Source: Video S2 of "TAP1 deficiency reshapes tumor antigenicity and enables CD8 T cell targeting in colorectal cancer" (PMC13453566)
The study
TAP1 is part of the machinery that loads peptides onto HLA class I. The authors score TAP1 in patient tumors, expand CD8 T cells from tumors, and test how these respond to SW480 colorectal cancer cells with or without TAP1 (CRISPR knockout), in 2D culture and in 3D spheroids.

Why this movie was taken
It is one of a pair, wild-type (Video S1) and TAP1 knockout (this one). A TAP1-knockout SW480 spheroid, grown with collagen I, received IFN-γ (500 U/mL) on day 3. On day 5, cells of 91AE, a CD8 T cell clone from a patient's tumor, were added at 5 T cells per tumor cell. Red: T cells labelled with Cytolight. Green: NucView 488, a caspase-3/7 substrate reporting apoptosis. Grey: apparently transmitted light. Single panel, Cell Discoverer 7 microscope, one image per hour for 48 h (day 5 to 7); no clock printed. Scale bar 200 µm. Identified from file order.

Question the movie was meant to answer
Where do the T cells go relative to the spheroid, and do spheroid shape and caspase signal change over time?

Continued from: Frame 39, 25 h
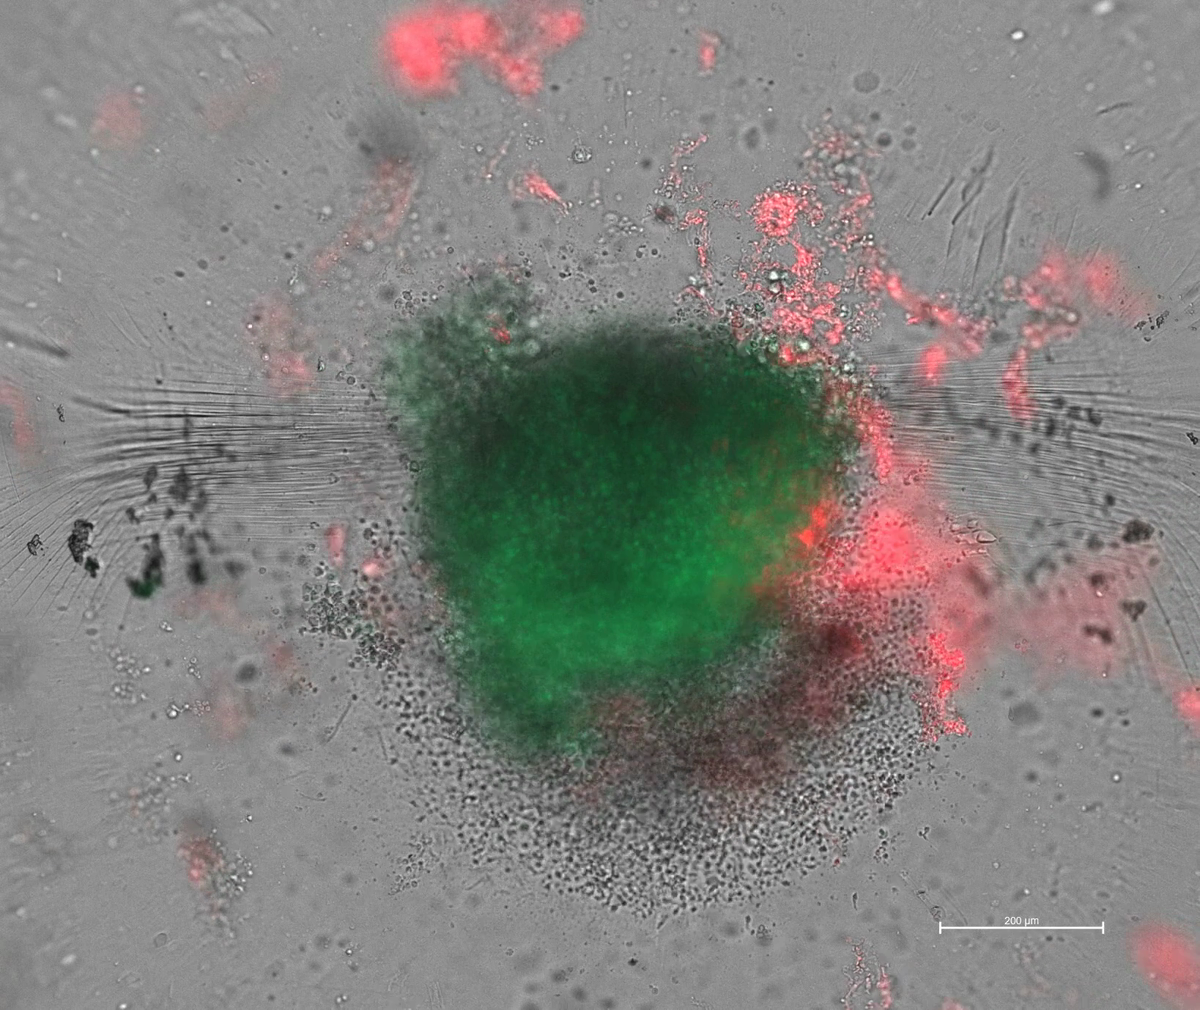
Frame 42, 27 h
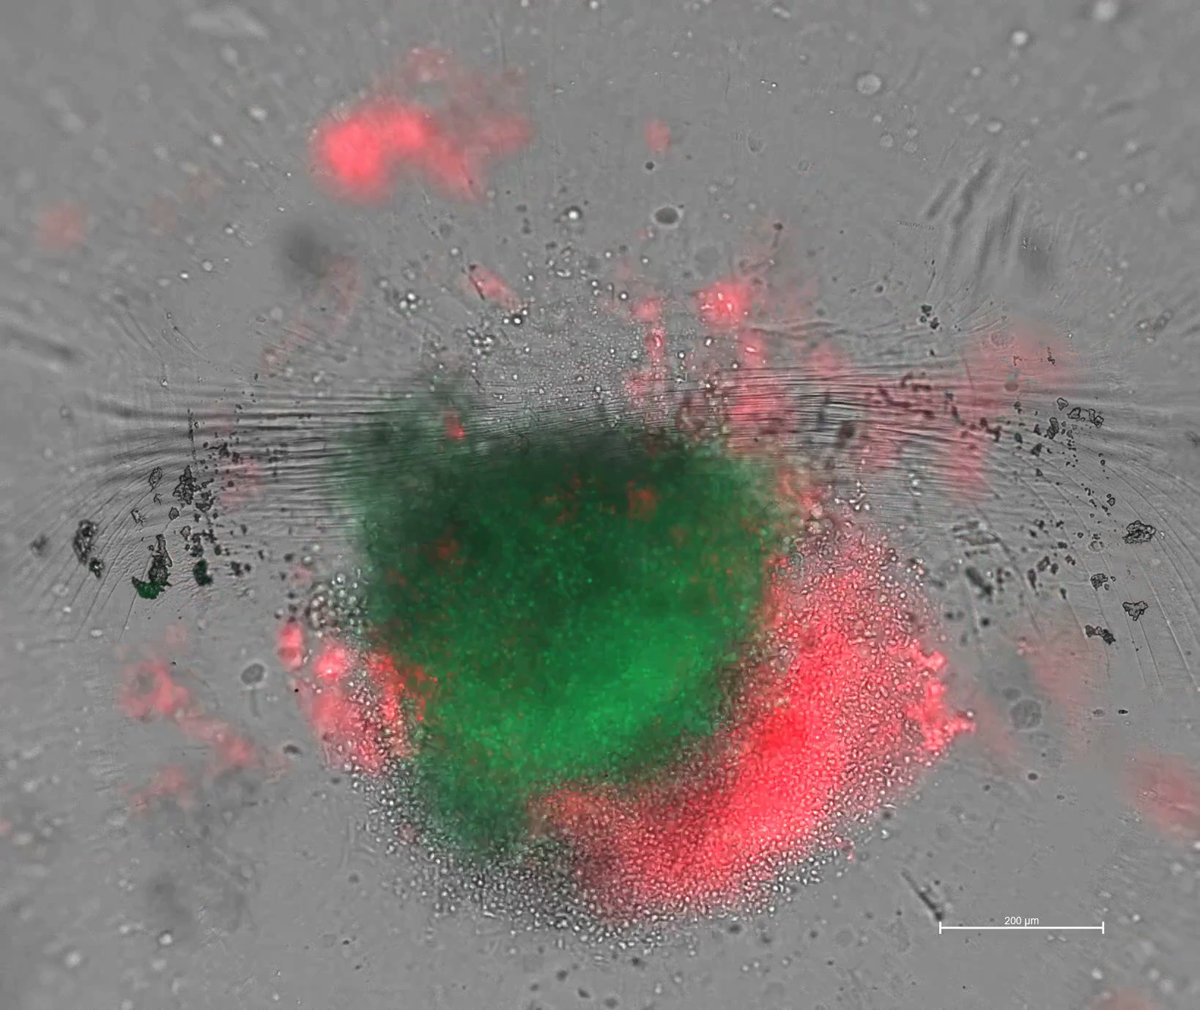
The TAP1-knockout spheroid is still poorly anchored: it holds position for an hour, then slides about 120 µm over the loose cell layer by 27 h. Distant T cell groups travel the same way by similar distances while floor marks stay put, again favouring flow or matrix movement over homing.

The loose layer now shows bright Cytolight across a broad crescent beside the tumor, and another T cell group appears against the opposite flank. Both become visible at 26 h, before the slide, together with a focus shift toward the floor, so this reveals T cells rather than recruiting them. It suggests that much of the layer, which showed little label at the earlier focus, is T cells. Rounded cells exposed where the mass had been suggest that the layer extends beneath it.

The bright marginal strip fades at this focus, but small Cytolight patches over the mass move with it, so some T cells probably adhere to its underside or sit within it. Caspase-3/7 signal in the mass keeps growing, without a new rim along the crescent, so the apoptosis is not concentrated where T cells are most abundant.

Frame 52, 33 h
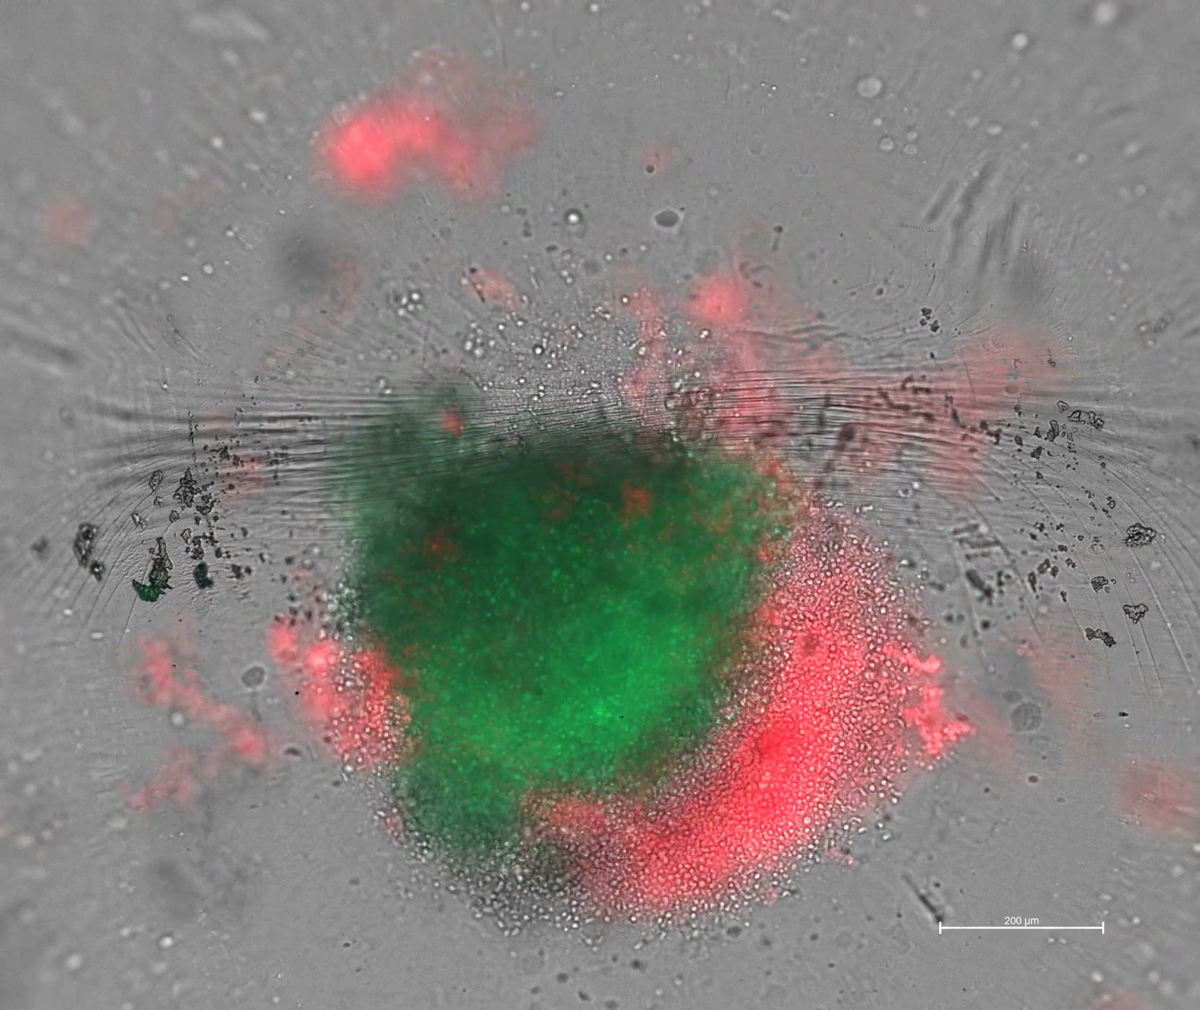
The TAP1-knockout spheroid now stays put for six hours, creeping only about 10 µm and keeping its bulk, outline and side lobe, so whatever drove its slides has faded or the mass has found support. This is the longest undisturbed exposure to T cells since the first large shift, and therefore a cleaner test of contact killing. Apoptosis climbs steadily: caspase-3/7 signal in the core gains about 15%, with no matching change of focus. The gain lies inside the mass and in its side lobe; the strip facing the Cytolight crescent barely changes, so no contact rim forms.

The T cell layer neither closes around the tumor nor clearly advances into it. A band of unlabelled or weakly labelled cells still separates much of the crescent from the dense edge, and the small Cytolight patches over the mass keep their places. Limited T cell motility, a collagen barrier or weak recognition could each keep them outside. The interior death could come from soluble T cell factors, from T cells beneath or within the mass, or from IFN-γ and oxygen stress in the tumor itself. Part of the brightening could also be slow dye entry into earlier dead cells, and hourly images miss brief individual contacts.

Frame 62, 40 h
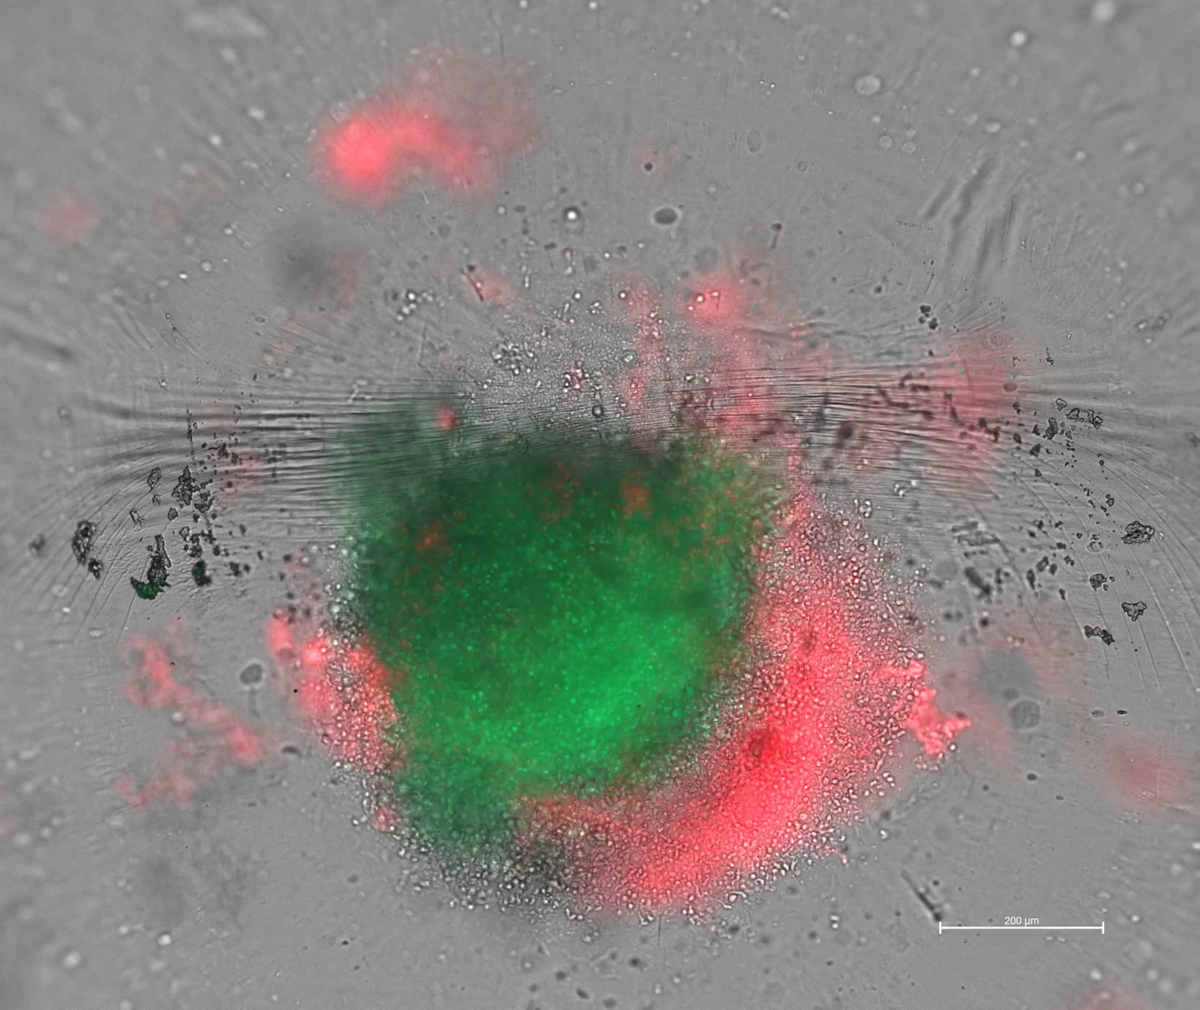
The TAP1-knockout spheroid has now rested for about 13 hours with its bulk and side lobe intact, but apoptosis inside it keeps rising. Caspase-3/7 signal in the core gains nearly a fifth between 33 and 40 h, and distinct bright spots become about half again as numerous, as expected if further separate cells activate caspases. The side lobe and the margin away from the crescent brighten too, whereas the strip facing the crescent changes little, so no contact rim forms. Death without visible breakup suggests that dying cells remain held in the dense mass.

The crescent itself slowly reorganizes. Its outer cells become less tightly packed, with gaps and irregular outlines, while Cytolight concentrates along its middle and in a small clump there. Local crawling and T cell-to-T cell adhesion could do this, which would weaken a complete lack of motility as the reason for poor entry. Settling or slow matrix relaxation could also contribute. The layer shows little caspase signal, so widespread apoptosis of its cells is unlikely.

None of this becomes a clear directed advance: the tumor edge stays largely separated from the brightest T cells, and the Cytolight patches over the mass persist almost in place. Cytolight speckle strengthens at the tumor margin near one end of the crescent, but the mass creeps about 10 µm away over the same hours, so entry is not shown.

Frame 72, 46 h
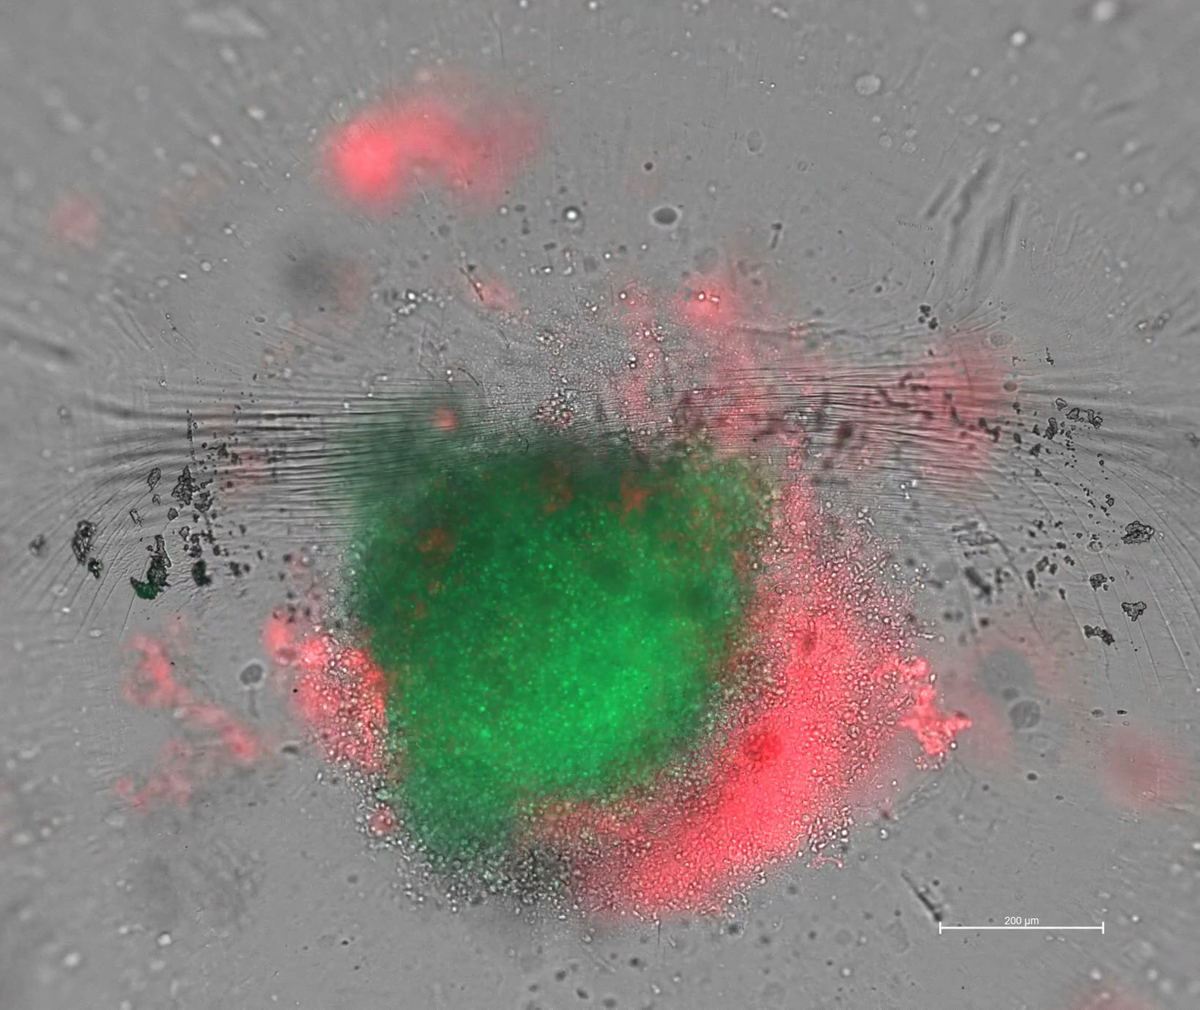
Apoptosis in the TAP1-knockout spheroid is still increasing, although a little more slowly: between 40 and 46 h caspase-3/7 signal in the core gains about a tenth, and more bright spots appear within the mass and its side lobe. The spheroid stays anchored with its bulk and side lobe intact. T cells of the 91AE clone have now been close to it for about 19 undisturbed hours, yet no caspase rim grows beside the crescent. The death is therefore not concentrated at the visible contacts; this leaves open soluble T cell signals, hidden T cells and stress within the tumor.

The border is not static. The band between tumor and crescent becomes more distinct as separate rounded cells, some faintly tinged with caspase signal, while the inner part of the crescent thins. T cells withdrawing or rearranging, or tumor cells loosening from the edge, could explain this; overlying haze makes the faint signal hard to assign.

On the opposite side, a small Cytolight-tinged clump lies close to the tumor edge by 46 h. It probably is one seen about 50 µm away at 40 h, which moved while nearby marks held still. That would support some local motility, but one clump does not show homing.

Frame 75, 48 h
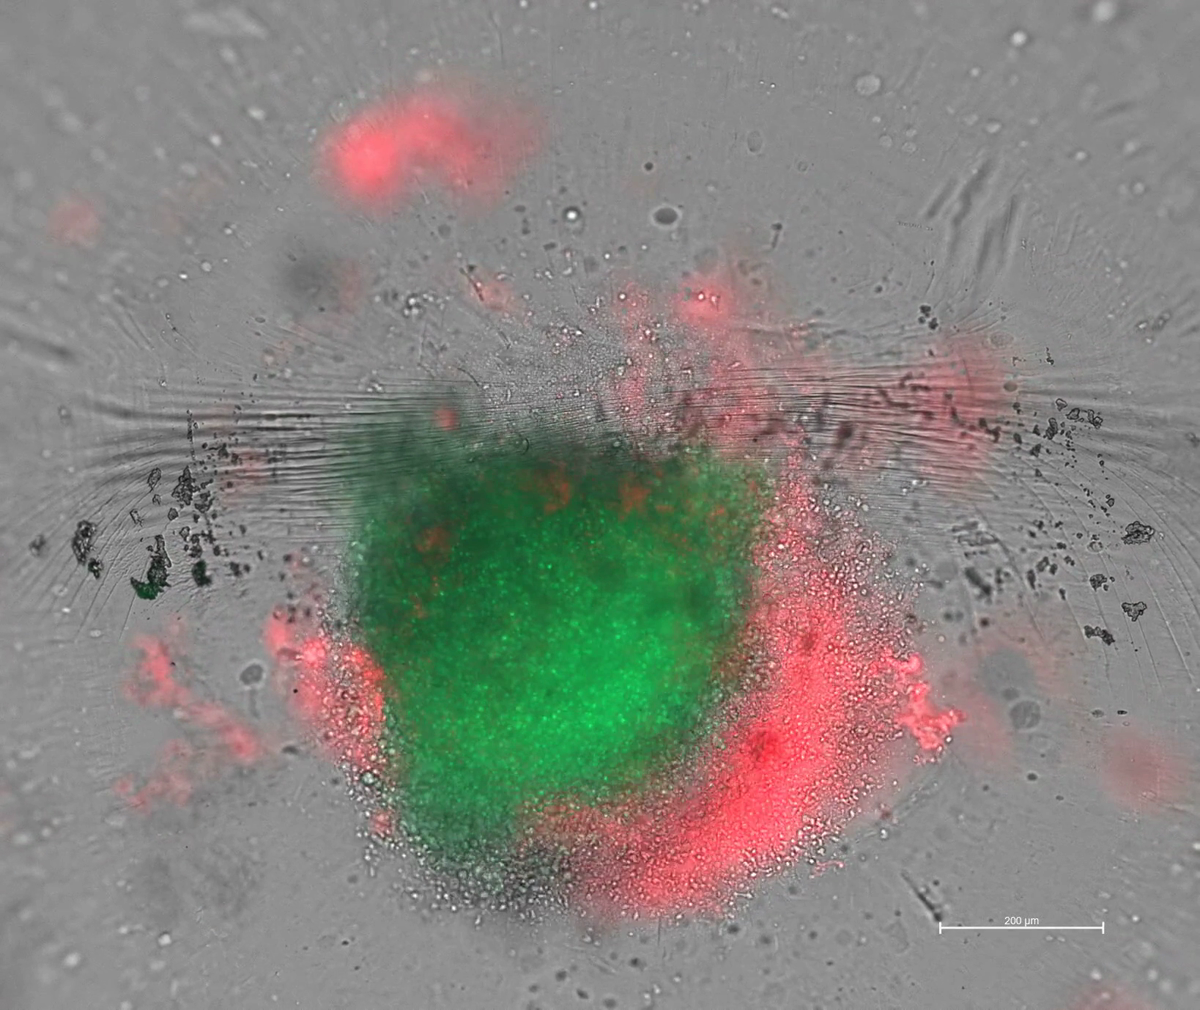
The TAP1-knockout spheroid reaches 48 h without breaking up, but with its strongest caspase-3/7 signal of the movie. It has stayed anchored for about 21 h with its bulk and side lobe intact, while apoptosis reporting in the core grew by about half over that rest and is still edging up at the end. No rim has formed beside the T cells. Rounded cells along the crescent and lower margin look slightly more separate, probably from continued loosening or a small focus change.

The Cytolight-tinged clump near the edge opposite the crescent is no longer recognizable there from 47 h. It may have dispersed, moved away or slipped beneath the mass, so its arrival is not evidence of stable attachment.

Overall, 91AE T cells remain mostly beside the tumor, with possible shallow or underlying contact but no proven infiltration. Apoptosis rose throughout, without tracing visible T cell contacts. The companion wild-type movie shows T cells packed against a spheroid of similar size, yet caspase signal there is almost absent for about 20 h and only scattered and weak by 48 h. Loss of TAP1 therefore does not protect this spheroid; recognition of TAP-independent peptides by 91AE, or a knockout spheroid more prone to die on its own, could explain the difference. One pair with unknown display settings cannot decide, and attributing death to 91AE still needs a T-cell-free knockout spheroid.

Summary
CD8 T cells kill after their receptor recognizes peptide on HLA class I. Losing TAP1 should shift that display to TAP-independent peptides, but not abolish it: the authors report that IFN-γ raised HLA class I on these spheroids, TAP1 knockout included. This TAP1-knockout SW480 spheroid began with 91AE T cells already along its flank and faint caspase-3/7 signal. In the first hours, T cell strands on one side streamed inward and one joined that bank. Apoptosis reporting filled the mass by 7 h, reached loose tumor cells by about 10–14 h, and then kept climbing to 48 h with no plateau. Between 19 and 22 h, and again by 27 h, the spheroid slid as one coherent mass (by about 330 µm, 90 µm and finally 120 µm), probably through flow or poor anchorage. A focus change at 26 h revealed many T cells in a crescent beside it. From 27 to 48 h the spheroid stayed put and kept its bulk while the crescent slowly rearranged. Over those hours core caspase signal grew by about half and bright spots roughly doubled, but no rim formed beside the T cells.

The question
The movie answers partly. T cells stay mostly beside the spheroid, as a bank at 0–19 h and a crescent at 27–48 h, with no proven inward front. Cytolight patches over the mass leave shallow entry or underlying contact open. Spheroid shape changes early, from round to wedge-like, and its position changes greatly around 20–27 h, but it does not break up. Caspase signal rises throughout, fastest in the first 7 h and still by 10–20% in each six-to-seven-hour interval after 27 h. The late rise occurs at nearly constant focus, so it is not a focus effect; accumulating or slowly entering dye may contribute. In the companion wild-type movie, T cells crowd a spheroid of similar size, yet caspase signal is almost absent for about 20 h and only scattered and weak by 48 h. So the knockout shows more apoptosis, not less. One pair with unknown display settings cannot prove a TAP1 effect, and without a T-cell-free spheroid the death cannot be credited to 91AE.

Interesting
1. Caspase signal is far stronger in the TAP1-knockout spheroid than in its wild-type partner, although both face abundant T cells. 91AE might recognize a TAP-independent peptide, as other human CD8 T cells do on TAP-deficient cancer cells [PMC8783882], or the knockout spheroid might simply be more fragile; its signal was already visible at the start. I am confident of the difference between the two movies, not of its cause. Test knockout and wild-type spheroids with and without 91AE at identical exposure, with HLA class I blockade.

2. Apoptosis grows in the interior and in the side lobe far from the main T cell bank, while the strip facing the crescent hardly changes. IFN-γ stress, soluble T cell factors, hidden T cells or detachment could cause it. SW480 cells can die through Fas ligand [PMC2376352]. I am fairly confident of the pattern, though overlying cells may mask the strip. Test T cells behind a permeable membrane, and Fas ligand blockade.

3. Small Cytolight patches move with the tumor by 27 h and barely change place through 48 h. They may be T cells trapped in, or adhering beneath, the mass. Confidence is moderate for attachment and low for depth. Confocal stacks or cleared sections stained for CD8, granzyme B and cleaved caspase-3 would locate them. The same sections stained for EpCAM and CD3 would identify the weakly labelled band between tumor and crescent.

